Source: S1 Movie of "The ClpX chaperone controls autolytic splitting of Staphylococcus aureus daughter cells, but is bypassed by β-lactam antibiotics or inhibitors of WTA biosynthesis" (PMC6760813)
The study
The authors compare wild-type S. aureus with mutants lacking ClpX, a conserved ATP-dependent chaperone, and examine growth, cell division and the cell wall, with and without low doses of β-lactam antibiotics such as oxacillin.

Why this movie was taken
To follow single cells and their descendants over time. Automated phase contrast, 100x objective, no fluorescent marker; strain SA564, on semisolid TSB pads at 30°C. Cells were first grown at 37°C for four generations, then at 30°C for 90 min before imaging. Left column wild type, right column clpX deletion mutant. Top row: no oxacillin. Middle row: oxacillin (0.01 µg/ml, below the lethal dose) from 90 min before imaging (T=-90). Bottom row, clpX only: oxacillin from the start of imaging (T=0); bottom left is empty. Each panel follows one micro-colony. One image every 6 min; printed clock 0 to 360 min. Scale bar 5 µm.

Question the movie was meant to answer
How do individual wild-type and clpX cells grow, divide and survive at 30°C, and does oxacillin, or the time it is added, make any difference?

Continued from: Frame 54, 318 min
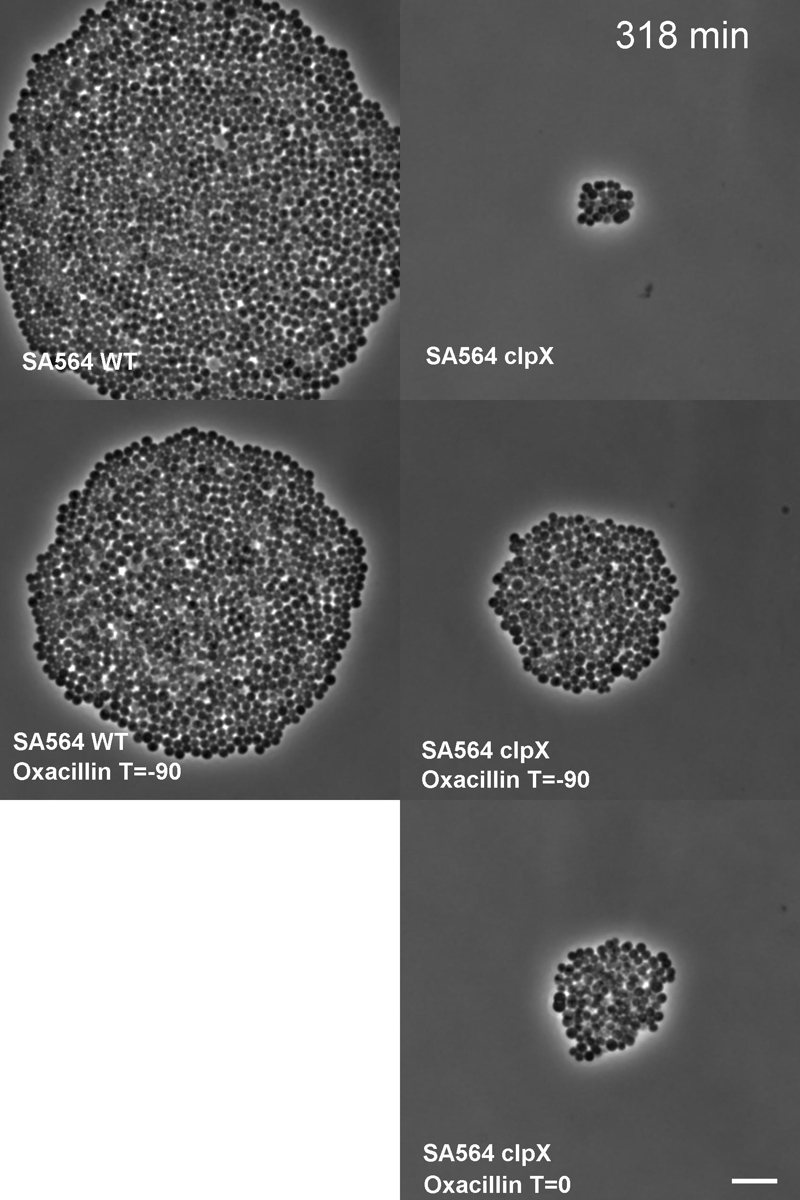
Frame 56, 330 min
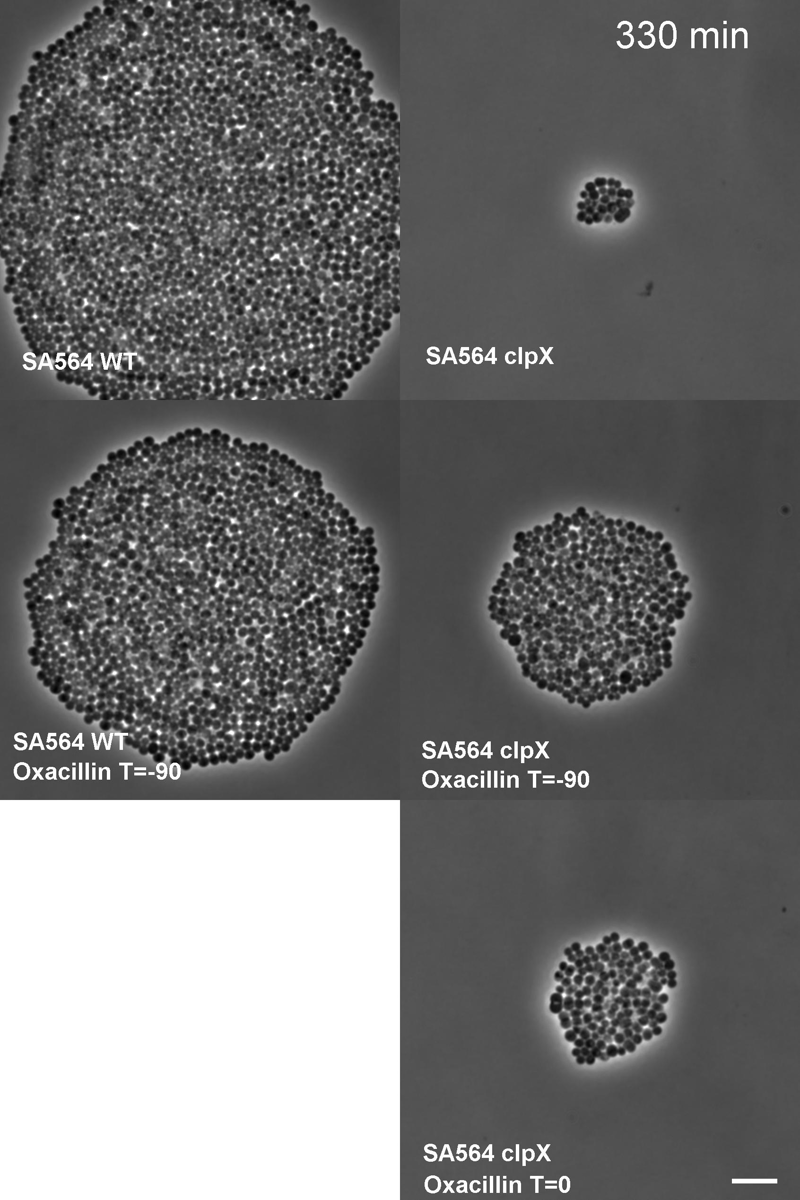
Early-drugged clpX cells now lead in relative spread: their colony grows a little under 1.2-fold, with daughters pushing out on most sides, against about 1.07-fold for the treated wild type, whose many more cells are crowded enough to hide growth. One conspicuously dark mutant coccus that sat at the lower margin is enclosed as neighbours grow past it, so it may be stalled, or merely riding above the layer.

Inside the treated wild type, the loose central and lower spots close while a short cleft opens between intact cells near one flank by 324 min. Growth pressure probably shears groups of cells apart, so bright gaps alone do not mean lysis. The pale patch in the untreated wild type is no longer distinct by 330 min, leaving the cell death I considered probable unproven.

With oxacillin from time zero, clpX cells spread just under 1.1-fold, and the two-lobed edge cell still does not separate. Untreated clpX cells shift into a rounder cluster without clear daughters, so their arrest persists.

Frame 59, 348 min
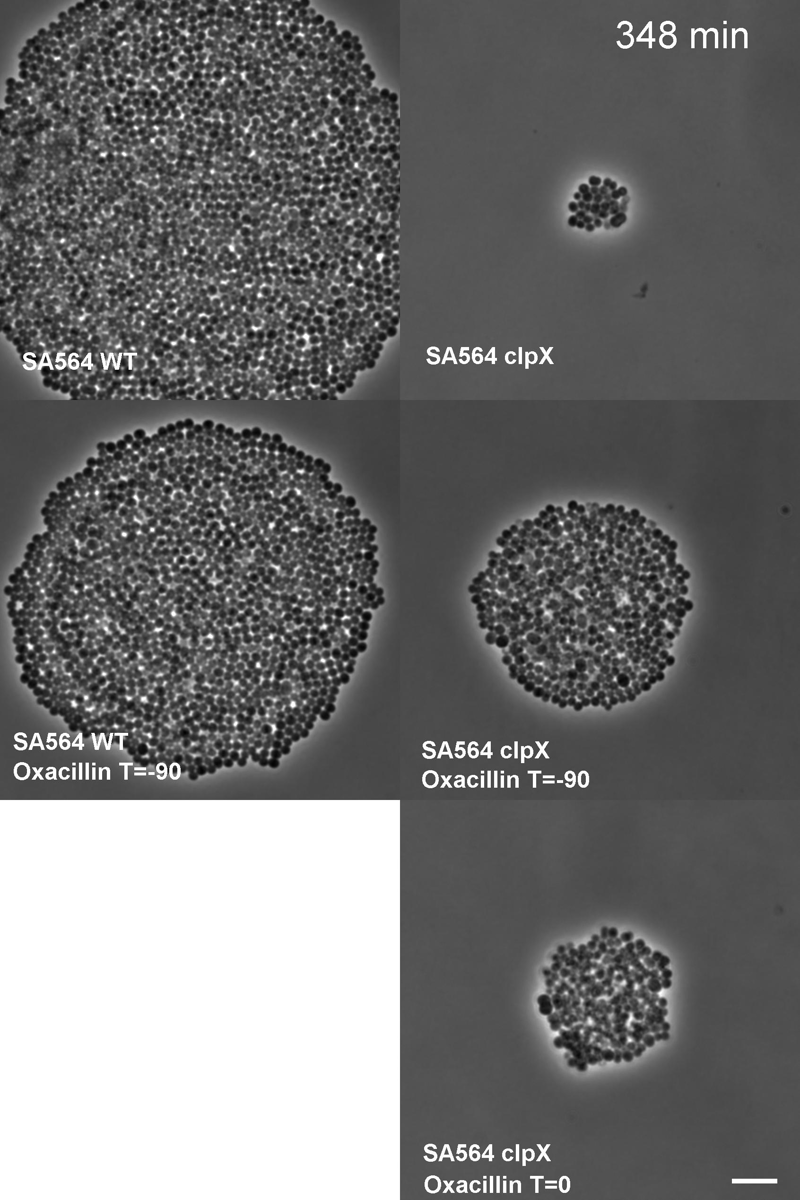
Wild-type and all three clpX lineages are growing, and clpX cells keep bursting at their margins even with drug. In the early-drugged mutant, a swollen, dark cell on the margin at 330 min is a pale, broken outline with a small dark fragment at 336 min, which fades over the next frames while its neighbours stay dark. This is the clearest lysis here: the cell enlarged, failed to split, and emptied within one frame. A small edge cell of the late-drugged cluster also pales by 342 min. These losses do not stop either colony. Over these 18 min early-drugged clpX spreads about 1.2-fold, late-drugged slightly less and the treated wild type just over 1.1-fold. The early-drugged mutant's scalloped margin becomes smoother as daughters fill its bays, and its oversized dark coccus remains single, consistent with a stalled cell.

In the treated wild type, the cleft closes by 336 min, supporting shear between intact cells over lysis. The late-drugged mutant's large edge cell stays dark, two-lobed and joined while neighbours proliferate.

Untreated clpX cells also gain nearly 1.2-fold in area, opening a small notch by 342 min and adding several small cocci. Their cluster now shows somewhat over 25 dark cocci, against about a dozen near 114 min, so "arrested" was too absolute: some divide very slowly, although unstacking may also have revealed cells. The two ghosts and the oblong undivided cell remain beside them.

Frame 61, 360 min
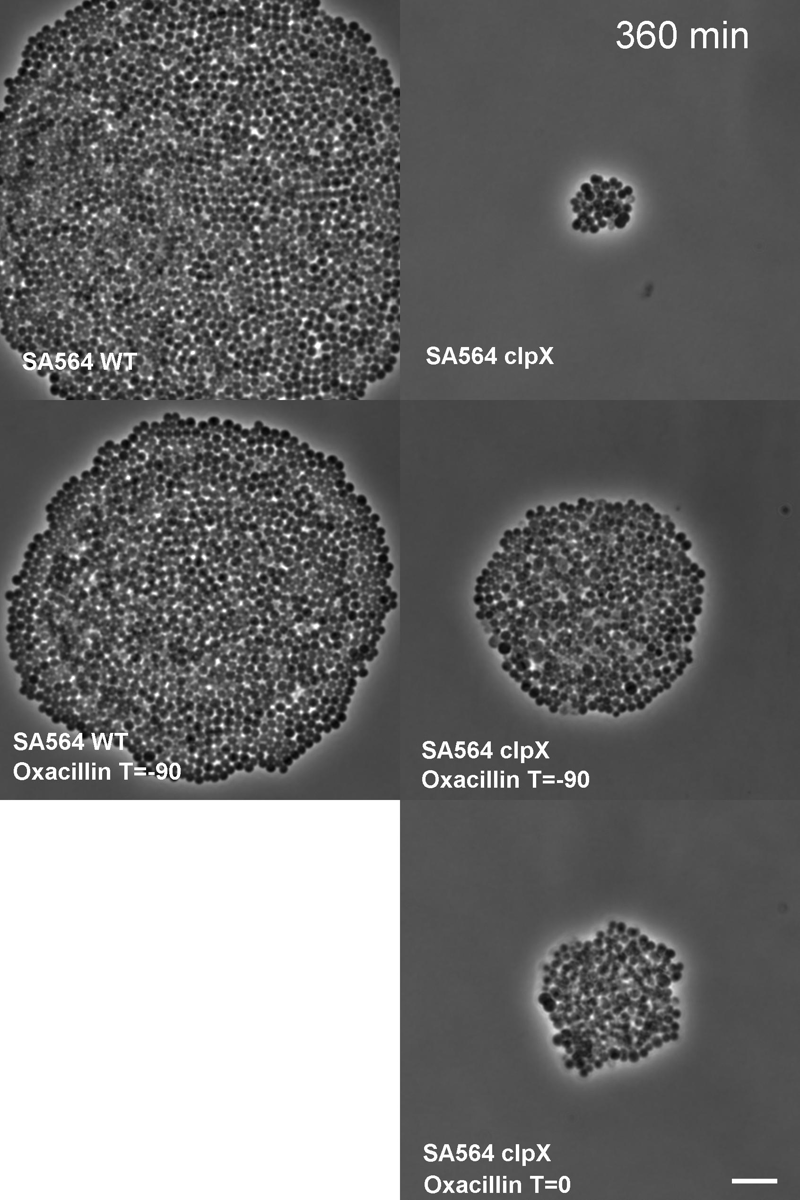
Wild-type and all clpX lineages are still growing when the movie ends. Over 12 min the treated wild type spreads about 1.07-fold and each clpX cluster, including the untreated one, a little over 1.1-fold; crowding probably hides most growth in the larger colonies. The pale spot inside the early-drugged mutant closes by 360 min, favouring rearrangement over lysis. Its margin still carries ghosts of lost cells and several greyer ones. On the late-drugged cluster's edge, a coccus that is dark at 348 min is pale at 354 and 360 min, probably another lysis. The large edge cell there remains dark and joined, but its lobes now tilt against each other, as daughters hinged at one side would.

Untreated clpX cells have reached only about 30 dark cocci, beside two pale outlines of cells that lysed and one oblong, undivided cell. Early drug gives several hundred cells and late drug perhaps 150-200. In these lineages oxacillin therefore relieves the mutant's growth defect, more strongly when given early, but does not abolish cell loss or stalled separation. Restored balance between septum building and splitting is plausible, but septa were never resolved, and one colony per condition cannot establish how general this is.

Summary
*S. aureus* grows by balancing new, penicillin-binding-protein-cross-linked septal wall against autolysin cutting that splits daughters. Untreated wild-type cells kept this cycle turning: one tetrad became about 14 cells by 66 min and nearly 400 by 216 min, doubling every 30-35 min until crowding and the image border hid further growth. Oxacillin first slowed wild type to a doubling in about 45-50 min and swelled its cells, but from about 114 min the colony doubled in about 30 min. Untreated clpX cells went from eight to about twelve by 66 min, then almost stopped until 240 min. Two cells lysed abruptly (108 and 282 min), another swelled into an oblong body that never split, and slow growth afterwards left about 30 cells. Pretreated clpX cells proliferated steadily to several hundred, doubling in about 54 min. Those drugged from time zero slowed after their first doubling but never stalled, averaging about 68 min and reaching perhaps 150-200. Marginal cells still burst in both drugged clpX colonies. The cause is invisible here. Other work reports that ClpXP degrades the splitting amidase Sle1 and oxacillin delays splitting (PMC7187620), and that at 30°C aberrant septa plus excess Sle1 split clpX daughters too early and lyse them, which β-lactams prevent (PMC8212132). The lysis and partial rescue seen here fit that.

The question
The movie answers clearly for five lineages, not for populations. At 30°C wild type divides fast, while clpX barely grows and loses cells (108, 204, 282 and 360 min). Low-dose oxacillin slows wild type early but strongly improves clpX growth, without reaching the untreated wild-type rate. Adding it 90 min earlier gave a colony about 2.5 times larger in area at 360 min, yet adding it at time zero also helped, and was well ahead of no drug by 114 min. Timing remains tentative, because each condition has one colony. Survival is answered in part: sudden lysis is visible at cluster edges, but crowded interiors hide deaths, and phase-dark cells may be inviable. Wild type drugged at time zero is missing.

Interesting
1. ClpX mutant cells swell without splitting in all three conditions: an oblong cell without drug (162 to 360 min), a two-lobed cell with late drug (banded by 204 min, hinged by 360 min), and an oversized coccus with early drug (162 to 360 min). Oxacillin may relieve the average cell while leaving some with a septum that cannot be cut. I am confident they persisted, but less sure that each is one cell. Membrane and fluorescent D-amino acid labelling would tell.

2. Edge cells go from dark to pale within one frame: untreated clpX at 108 and 282 min, early-drugged at 306 and 336 min, late-drugged at 354 min. At an open edge, focus is a poor explanation. The 336 min cell was swollen beforehand, so failed splitting may precede bursting. Confidence is high for lost density, moderate for lysis as its cause. Propidium iodide imaging with focal stacks, and the same lineages lacking Sle1, could test it.

3. Treated wild type sped up after about 114 min despite prior exposure, yet a swollen body inside it paled from 228 min and flattened by 306 min. Cells may have adapted or drug may have decayed, with a few cells harmed earlier left behind. Confidence is high for the acceleration, low for its cause. Replicate colonies, fresh-drug perfusion and oxacillin measurements would separate these.

